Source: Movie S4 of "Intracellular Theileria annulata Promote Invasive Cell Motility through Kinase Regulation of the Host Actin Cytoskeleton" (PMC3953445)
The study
The authors use cultured bovine macrophage lines infected with the intracellular parasite Theileria annulata to ask how the cytokine TNFα and the host kinase MAP4K4 (called NIK in the mouse) relate to the shape, actin cytoskeleton and movement of the infected host cell.

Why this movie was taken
TaC12 cells (a T. annulata-infected macrophage line) were nucleofected with EGFP-NIKD152N, a kinase-dead form of MAP4K4 fused to EGFP, and filmed live 30 h later. Companion movies show cells given the wild-type EGFP fusion, and the same type of experiment in DIC. This is a single-panel fluorescence view; green is the EGFP fusion protein, so cells that do not express it are dark or not seen. No parasite or actin marker is shown. The printed clock runs from 11 to 3610 s, about 1 h. The caption gives 1 min intervals and 900× acceleration, but the file has 181 frames, about 125 of them distinct, so the exact interval is unsure. Scale bar 20 µm.

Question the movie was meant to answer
How do the shape, edges and position of a cell expressing the kinase-dead protein behave over one hour?

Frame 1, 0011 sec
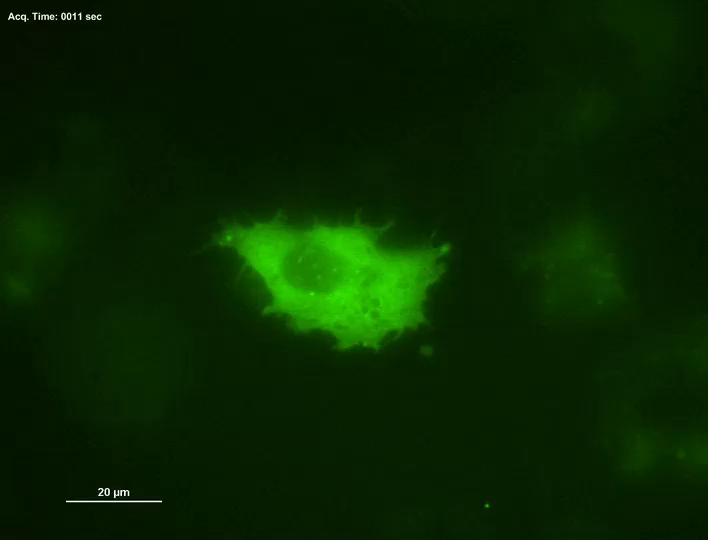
The system is a bovine macrophage transformed by Theileria annulata, whose schizont lives free in the host cytoplasm and keeps the cell proliferating and invasive. Such a cell moves when actin polymerisation pushes out protrusions, adhesions anchor them, and myosin contraction draws in the rear. In carcinoma cells, MAP4K4 promotes focal adhesion disassembly through moesin, and its loss stabilises adhesions (PMC10300198). Here the D152N mutant cannot phosphorylate substrates but may still bind partners, so it probably competes with the endogenous kinase. The test is whether protrusion, retraction and displacement persist over the hour.

At the start, the expressing cell is well spread and attached, about 50 µm long, with two drawn-out corners and no single broad leading edge. It is not alone: the companion DIC view of the same field (Movie S3) shows a cell pressed against its upper margin, other cells next to its nucleus-side corner and a rounded cell on the flank beside it, so only its lower and far edges face open substrate. EGFP-NIKD152N fills the cytoplasm, is much weaker over the nucleus, and collects in a few puncta, possibly vesicles or aggregates. Small round areas beside the nucleus exclude it; these are probably vacuoles, though parasite structures can't be ruled out without a marker. Short, thin spikes fringe the margin, with concave stretches between some of them, as expected of a cell held at discrete adhesions under tension. They could be growing filopodia or retraction fibres left by a withdrawing edge; only later frames can tell.

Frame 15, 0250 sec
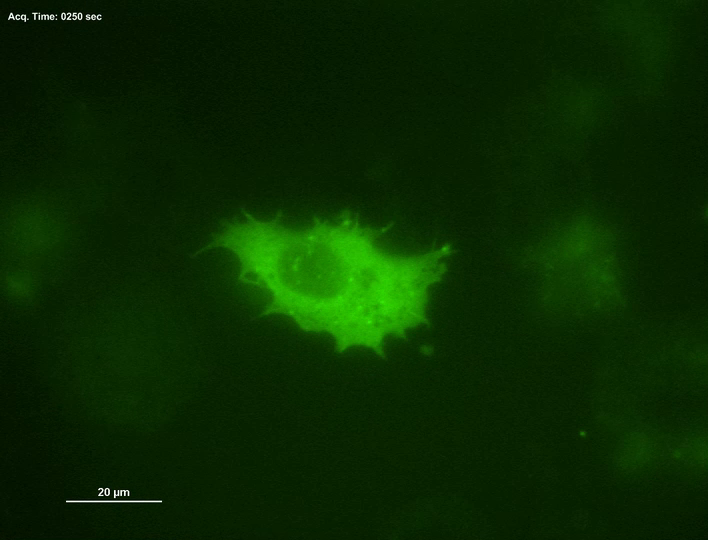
The cell is remodelling its edge without travelling: over four minutes the nucleus and cell body stay in place while different stretches of margin behave differently. On the flank below the nucleus-side corner, thin spikes lengthen by about 130 s, then cytoplasm fills in between them, leaving a small loop of margin around an unfilled gap. That order suggests actin-driven protrusion advancing between filopodia, so at least these spikes are probably not retraction fibres. The corner itself broadens and draws out a fine, tapering process.

The opposite, lower margin changes from ragged to smooth concave arcs between sharp points, as expected if contractile cortex pulls inward between anchored sites. A thin extension near the small detached body appears at about 190 s and has gone a minute later.

Protrusion and local retraction therefore both persist with the kinase-dead protein present, but they are not yet coordinated into displacement. EGFP-NIKD152N puncta also rearrange, consistent with mobile vesicles, though focus could contribute.

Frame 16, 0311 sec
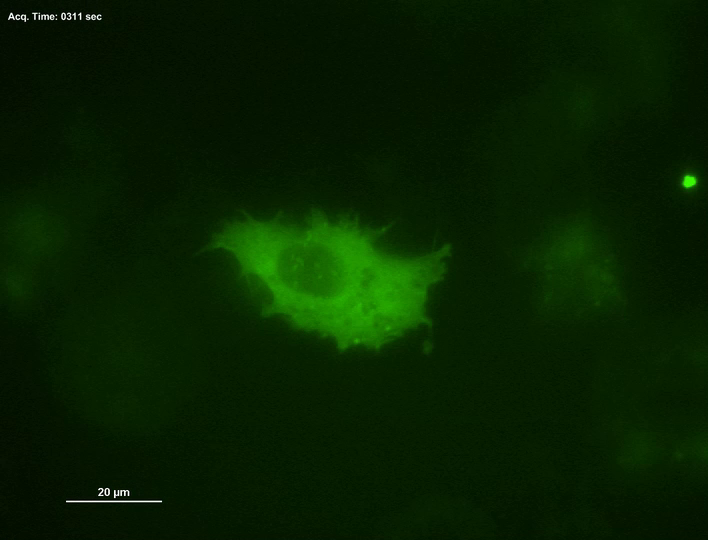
The cell keeps turning over its margin within a single minute, while its nucleus and body stay essentially in place. Along the upper edge, near the nucleus, a small thin sheet of cytoplasm now fills in between spikes, consistent with another local actin-driven protrusion. A fine spike beside the far corner has also lengthened.

The lower margin does the opposite: its pointed corners shorten and blunt, and the deep arcs between them become shallower and more irregular, as if some anchored tips were released or withdrawn. The small loop on the nucleus-side flank has disappeared, leaving a concave edge with only a faint veil beyond it, so that advance was short-lived.

The lower far-side corner reaches out a thin strand to the small body I called detached. In DIC that body is a refractile sphere about 4 µm across resting beside the cell, so the strand is probably a process touching a separate particle or cell fragment rather than a fibre with a swollen tip. Overall dimming includes the background, so it does not indicate loss of EGFP-NIKD152N.

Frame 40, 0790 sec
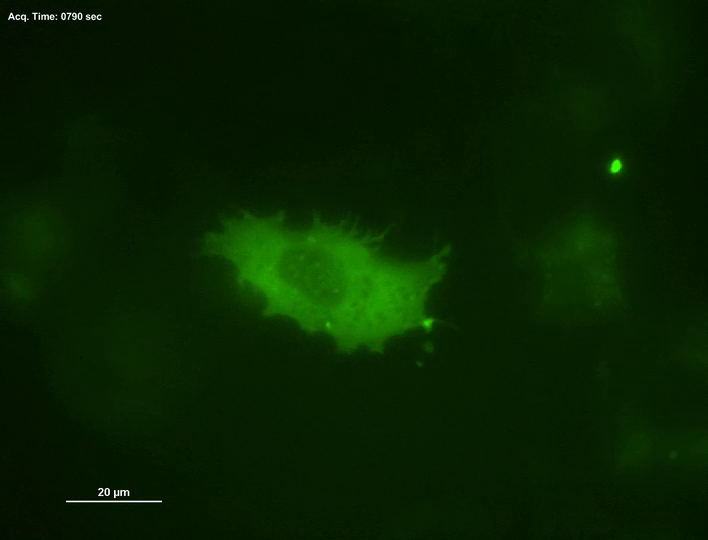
The cell is still remodelling its edge while its body barely moves: over eight minutes the nucleus and both far corners shift little. The largest change is on the flank below the nucleus-side corner, where cytoplasm fills the earlier hollow beside a rounded neighbour and carries the edge outward by about 2-3.5 µm, while the corner's tapering process shortens and blunts. The upper edge withdraws 1-2 µm between its spikes, leaving a comb of fine projections. DIC places this comb on the border with the adjoining cell, so the spikes may be retraction fibres, filopodia, or cytoplasm still held at that contact.

At the lower far-side corner, a stalk again reaches the small sphere at 431 s and has gone by 490 s, when a bright focus appears in its place. The focus brightens until 671 s, and from 730 s a fine process grows beside it, reaching about 6 µm by 790 s. The withdrawn stalk probably folded up and packed cytoplasm carrying EGFP-NIKD152N into that corner: DIC shows folded cell edge there and no separate particle, although captured debris isn't fully excluded. The nucleus looks more oval, perhaps deformed by cortical or cytoskeletal tension, though a focus change could contribute.

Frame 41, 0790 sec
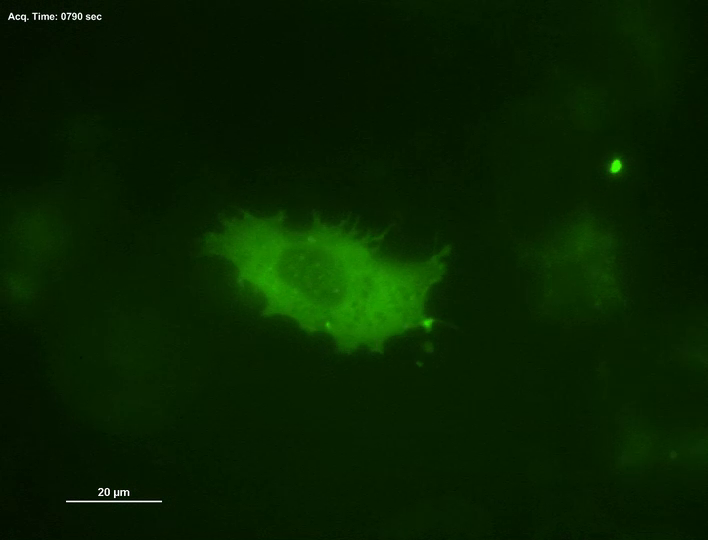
The cell shows no biological change here, because the clock still reads 790 s and this is a repeat of the same acquisition. The margin spikes, concave arcs, nucleus and EGFP-NIKD152N puncta all coincide with the previous frame. With no time elapsed, this match can't be taken as the kinase-dead cell pausing or its edge becoming stable. The reading so far stands: up to 790 s, this cell protrudes and retracts locally without displacing its body, and whether that continues must be judged from later clock times.

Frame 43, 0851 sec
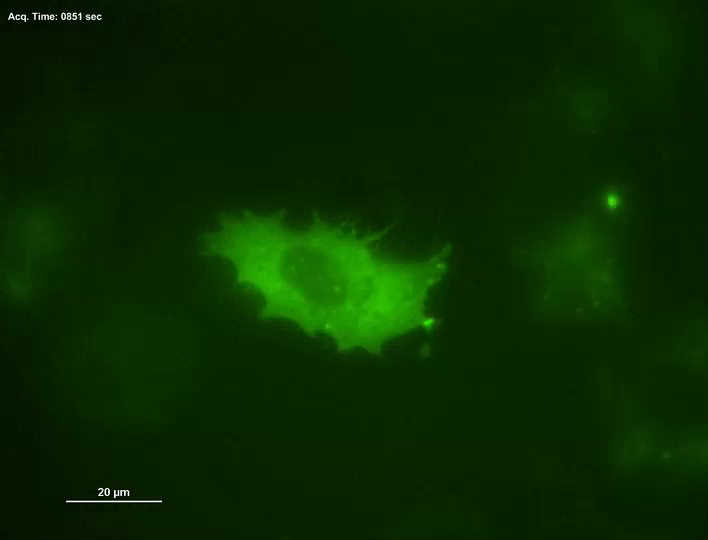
The cell goes on adjusting its edge in place: over this minute the nucleus and both far corners hold position, so local turnover still produces no travel. The fine process beside the bright focus shortens to a stub, having been present at 790 s, so it was a transient extension, probably a filopodium that retracted or a fibre that lost its hold. The focus itself stays at that corner while starting to fade, as expected if it is folded cell material slowly being reabsorbed.

The far edge changes from a smooth arc to a more notched outline, while the lower margin regains sharper points separated by concave arcs. This fits renewed inward tension between sites that remain anchored, although adhesions aren't labelled. This image carries less fine detail than the one at 790 s, both in the cell and in the faint neighbour, so the changed look of the EGFP-NIKD152N puncta says nothing about vesicle movement.

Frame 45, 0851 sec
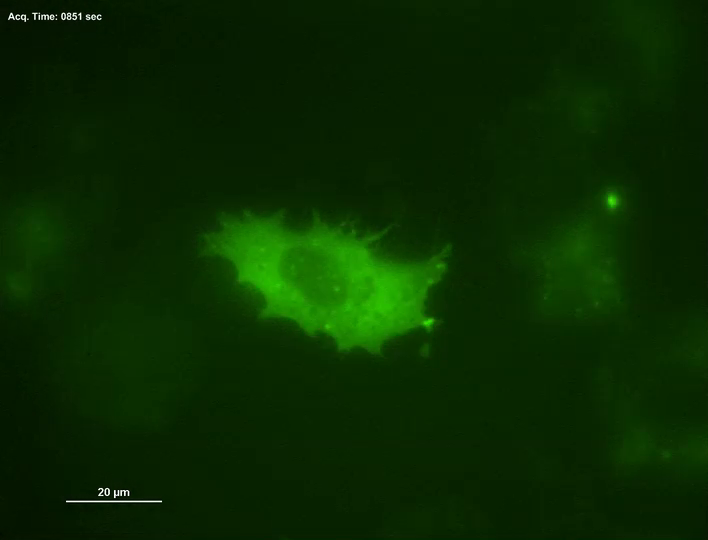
The cell has had no time to change: the clock still reads 851 s, and the spikes, concave arcs, nucleus, attached focus and nearby small body all coincide, so this is the same acquisition shown again. The match says nothing about whether the kinase-dead cell's edge is stable. Fine puncta differ slightly in clarity between the repeats, which only compression can cause, so small changes in EGFP-NIKD152N puncta between neighbouring times should not be read as vesicle movement. Local edge turnover without displacement remains the reading up to 851 s.

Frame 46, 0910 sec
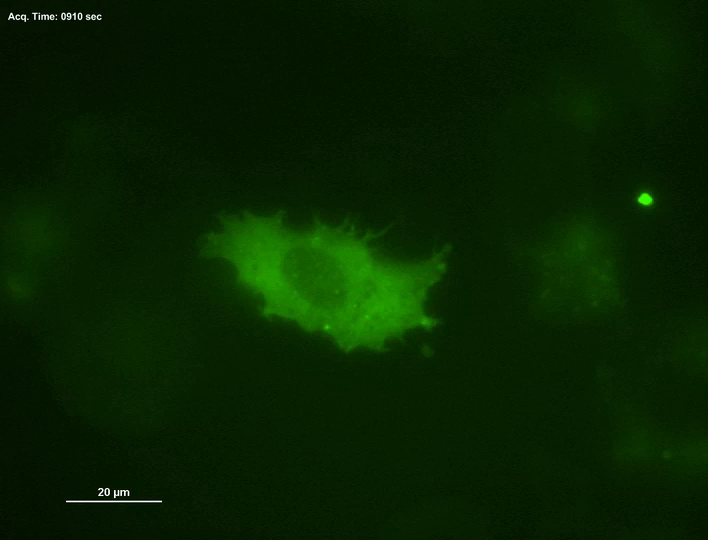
The cell is still reshaping its margin without moving its body: the nucleus and the drawn-out corners keep their places over this minute. Along the lower margin, the concave arcs become shallower and their edge more finely jagged, including next to the corner with the bright focus. Cytoplasm probably advances a little between anchored points as local tension eases, reversing part of the inward pull seen at 851 s. The far edge instead smooths back into a single concave arc, as expected of cortex under tension between two held corners. These opposite changes suggest that protrusion and contraction are balanced locally, with no front or rear established.

The corner focus stays with the cell while a free particle in the medium drifts about 7 µm, which supports its attachment. It is dimmer and more diffuse, but the neighbour's puncta also blur, so a focus shift could explain this without any dispersal of EGFP-NIKD152N.

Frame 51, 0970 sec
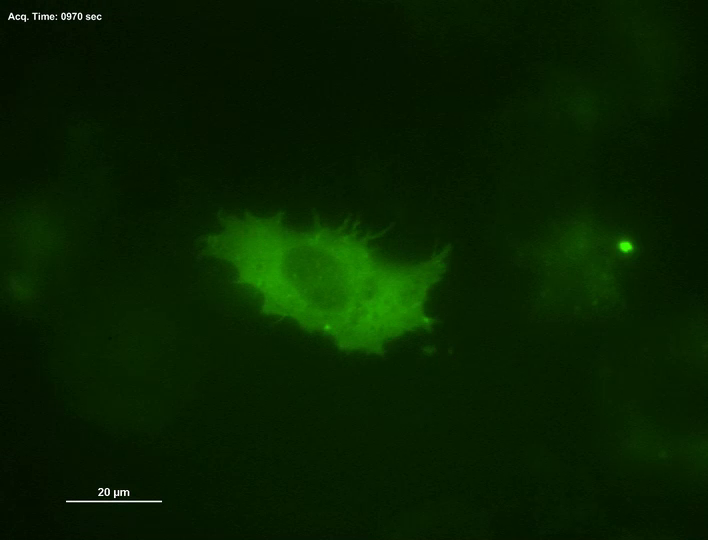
The cell again pulls in between its anchored points while its body stays put: over this minute the nucleus and drawn-out corners keep their positions. Along the lower margin, the fine jags seen at 910 s give way to smoother arcs between fewer, sharper points, including beside the corner focus. This probably reflects renewed cortical contraction, so the advance there lasted about a minute. The nucleus-side corner frays into fine spikes as cytoplasm thins between them, which suggests slight withdrawal leaving retraction fibres. The comb of projections on the upper edge persists and stands out more clearly.

Some of that clarity may come from a focus shift toward the substrate, since several EGFP-NIKD152N puncta over the cell body fade at the same time. The corner focus becomes compact again, so its earlier diffuseness was not lasting dispersal. The small nearby body flattens and a faint speck appears beyond it; this could be a shed fragment or drifting debris.

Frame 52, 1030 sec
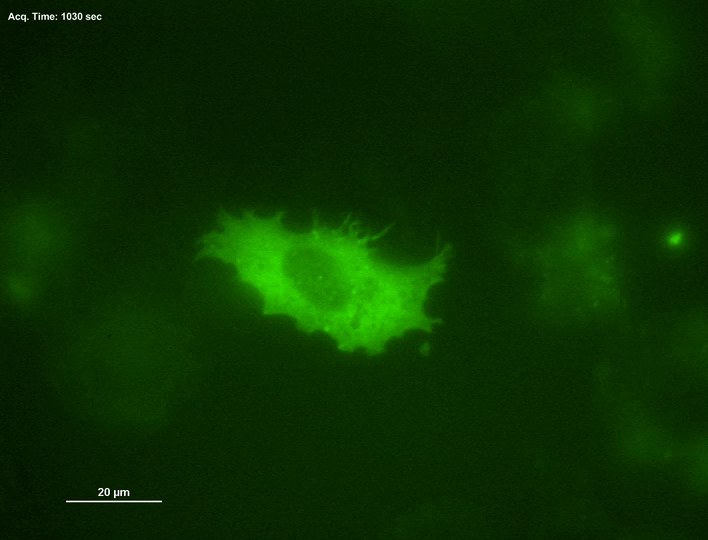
The cell keeps reshaping its margin around a stationary body: the nucleus, main corners and comb of upper spikes hold position over this minute. The nucleus-side corner, frayed at 970 s, now fills in with cytoplasm and draws out a point about 2 µm farther, a small, probably actin-driven advance. The flank just below it smooths into a longer concave arc, and a fine process farther along the lower margin is no longer visible. Together these fit local extension beside cortical tension, with some weak edge contacts withdrawn. The lower lobe becomes more scalloped, so tension there is still probably divided among several anchored points.

The bright focus at the lower far-side corner is no longer distinct, although the corner keeps a short spike; it may have detached, dispersed or left focus. Puncta over the nucleus reappear, so a focus shift is likely, and the earlier fading was probably not vesicle loss. Background brightens with the cell, so this isn't evidence of increased EGFP-NIKD152N.

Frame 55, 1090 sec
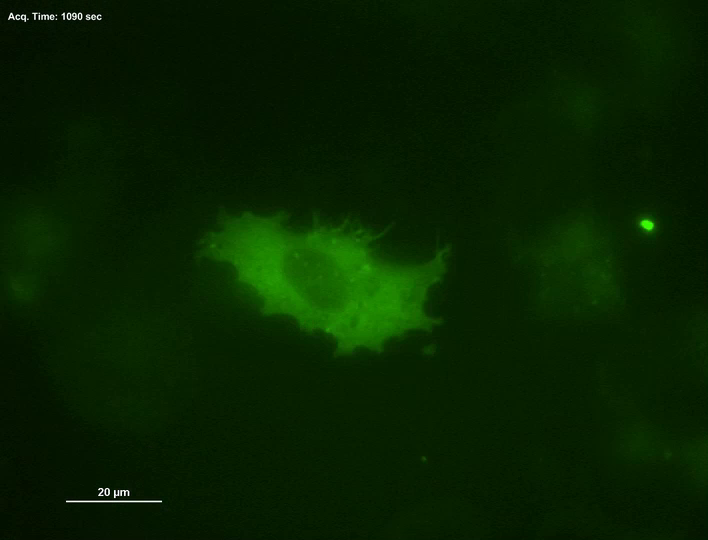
The cell keeps exchanging small advances and withdrawals around a body that stays anchored: over this minute the nucleus, main corners and upper comb of spikes hold position. On the upper margin at the nucleus-side end, cytoplasm partly fills the hollows between spikes, consistent with modest actin-driven advance. Just around that corner, the flank that had smoothed at 1030 s breaks into several short arcs, and the newly drawn-out point becomes fainter and frayed, so its advance was probably not consolidated.

The lower lobe loses its fine jags and forms a sharper point beside smooth, deeper arcs, as expected if cortical tension rises again between anchored sites. The same stretch has now alternated between jagged and arched several times, which supports cycling rather than steady retraction.

EGFP-NIKD152N puncta appear near the upper nuclear pole and far-side cytoplasm, perhaps moving vesicles, though focus could explain them. Cell and background dim together, so protein loss isn't indicated.

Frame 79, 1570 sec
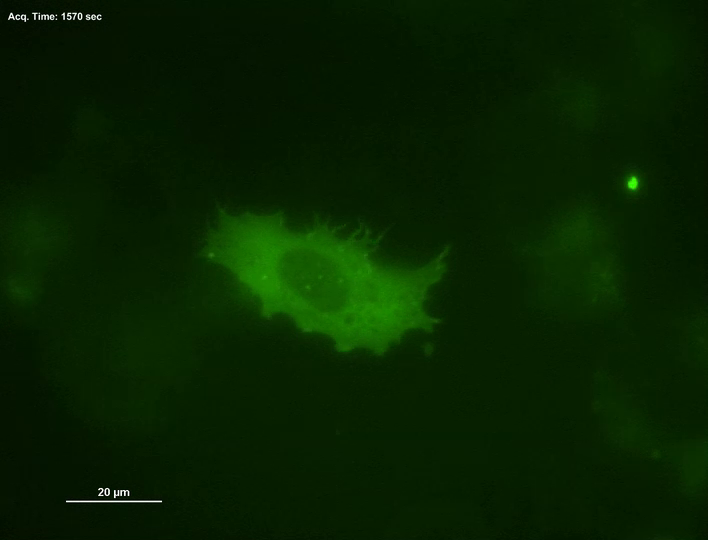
The cell is still working its margin without translocating: over eight minutes the nucleus, far corners and lower lobe keep their places. The nucleus-side corner loses most of its frayed fringe by 1570 s, and its outermost tip lies about 1-2 µm farther in, while the flank below it runs smoother and sits about 1 µm farther out. Cortical contraction probably drew in weakly held spikes at the tip as cytoplasm filled the hollow beside them, so this corner broadens rather than simply withdrawing. An upper spike on the same corner, more prominent since about 1330 s, remains. Local withdrawal beside a local advance fits edge sites working individually, rather than the whole-cell detachment needed for a retracting rear.

The spikes of the upper comb bend and rearrange but keep their stretch of edge throughout, suggesting a long-lived set of contacts with the adjoining cell or long-lived filopodia. The lower lobe remains scalloped, with no net advance.

EGFP-NIKD152N puncta stand out over a sharper nuclear outline, but the neighbour's puncta blur, so focus probably explains this better than recruitment.

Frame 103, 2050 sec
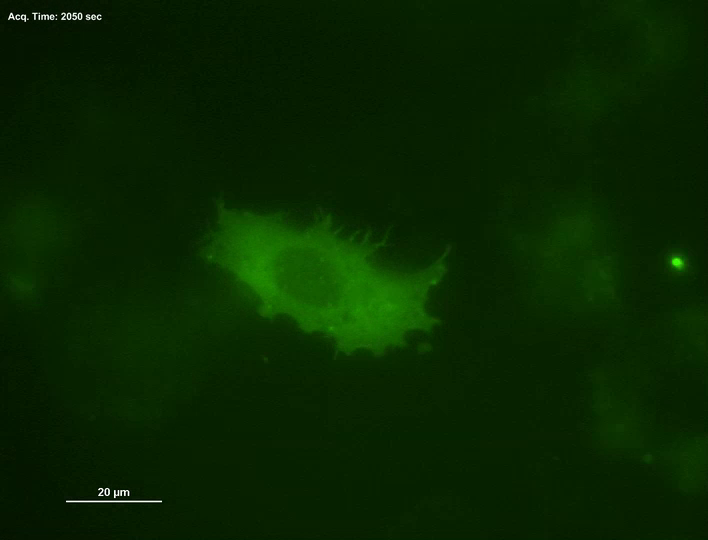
The cell is still reworking its contacts rather than leaving them: over these eight minutes its body, corners and lower lobe stay in place. At the lower far-side corner, it sends a stalk to the small sphere again; the two are joined from about 1631 to 1871 s and separate by 1930 s, with the sphere still in place. The process probably touched the sphere, failed to pull it in and let go.

On the upper margin, the crowded comb opens into fewer, more separate spikes rooted in the same stretch of border with the adjoining cell. Cytoplasm probably drew back between persisting tips. The upper far corner also thins to a curved process whose tip holds its position, as expected if cytoplasm withdraws from an anchored point. At the nucleus-side corner, the upper spike lengthens by 1-2 µm from about 1871 s, and a frayed fringe returns, so the withdrawal seen at 1570 s was not lasting.

A bright focus sits on an edge point of the flank below the nucleus from 1631 to 1871 s and then fades without any fine process growing from it. It could be an EGFP-NIKD152N cluster, a vesicle or a folded bit of edge. The cell therefore still extends and retracts its edge without becoming polarised.

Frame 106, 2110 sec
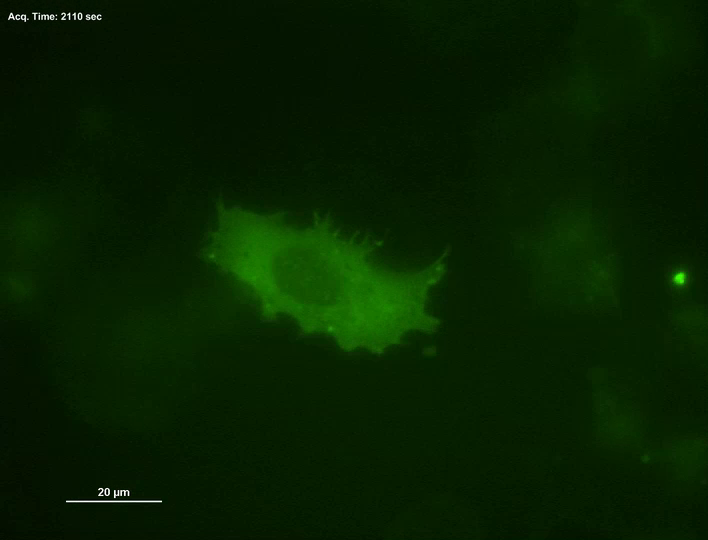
The cell withdraws some of its finest projections while its body stays anchored: over this minute the nucleus, main corners and upper spike hold position. At the far end of the upper comb, the longest spike loses about 3 µm and now ends in a compact, bright bead. A filopodium or retraction fibre probably lost its distal hold and recoiled, packing cytoplasm and EGFP-NIKD152N into its tip, though a vesicle there would look similar. Neighbouring spikes remain rooted, so release is again site by site.

The lower lobe loses a thin spike on its nucleus-side flank, and its margin pulls into a blunt point between concave arcs, another return from jagged to arched. The curved process at the upper far corner keeps its tip, consistent with a lasting anchor. The small sphere beside the lobe rocks by about 1 µm with no process reaching it.

A few puncta brighten near the lower margin, which focus could explain as well as recruitment.

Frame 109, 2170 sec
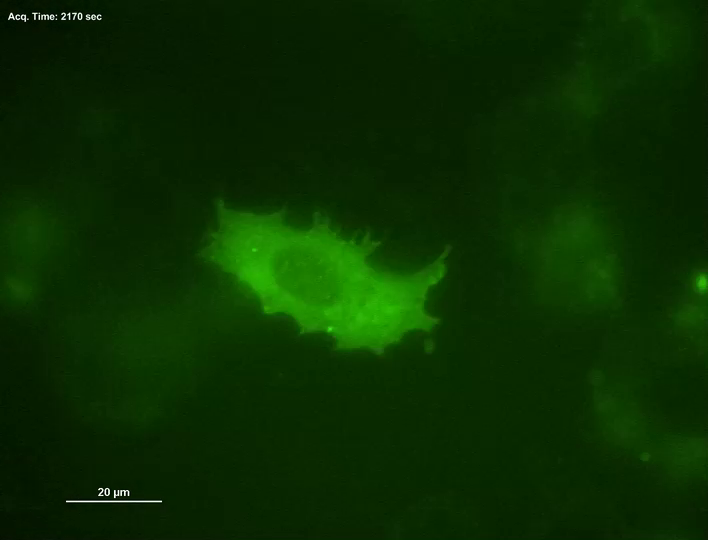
The cell tightens its edge slightly between anchored points while its body stays put: over this minute the nucleus, main corners and upper spike hold position. Below the nucleus, the blunt, ragged margin resolves into smooth concave arcs between sharp points. On the upper edge, a similar shallow arc now hangs between the upper spike and a newly distinct point before the comb. The inward shift is small, and the cell's outline area falls by only about 1%, so this could be a brief, mild rise in cortical tension borne by many held contacts; it is nothing like the one-sided contraction of a retracting rear.

At the far end of the comb, the beaded spike is replaced by a short wedge of cytoplasm joining neighbouring spikes. The bead was probably reabsorbed or dispersed, so its packing was brief.

An EGFP-NIKD152N punctum brightens in the nucleus-side cytoplasm while the one at that corner fades. A vesicle could cover those roughly 9 µm in a minute, but no path is visible and focus could explain both. The background brightens too, so increased expression isn't indicated.

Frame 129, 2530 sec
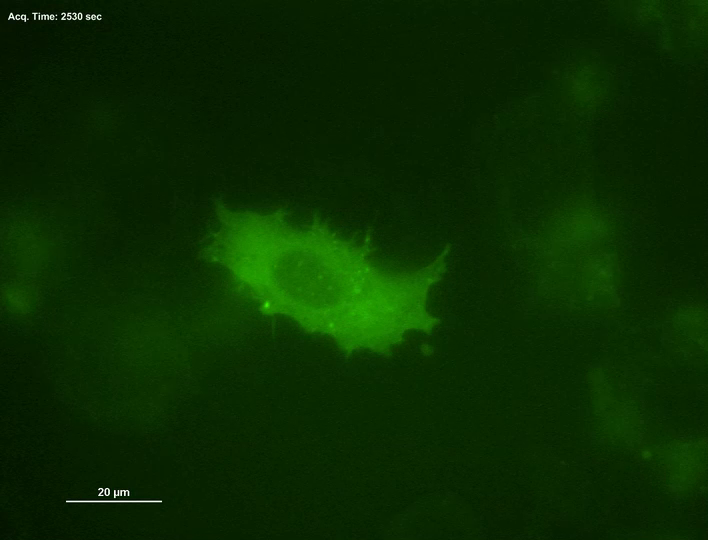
The cell extends a new fine process while its body stays put: nucleus, main corners and lower lobe hold position over these six minutes. On the flank below the nucleus, a bright focus appears by about 2230 s at the edge point that carried one between 1631 and 1871 s, and it brightens until about 2471 s. A thin, straight process emerges beside it around 2410 s, about 3 µm long, and reaches roughly 6 µm by 2530 s. The edge there does not withdraw as it lengthens, so this is probably an actin-driven filopodium rather than a retraction fibre. A focus also preceded a process at the far-side corner, but the earlier focus at this same point led to none, so any link between foci and new processes is weak. The focus could be an EGFP-NIKD152N cluster, a vesicle or a small fold of edge.

Along the comb, the wedge of cytoplasm withdraws, leaving separate spikes, one now longer and beaded. Below the nucleus, the deep arcs smooth out, suggesting that any rise in tension at 2170 s was temporary. More puncta show beside the nucleus, but focus could explain them.

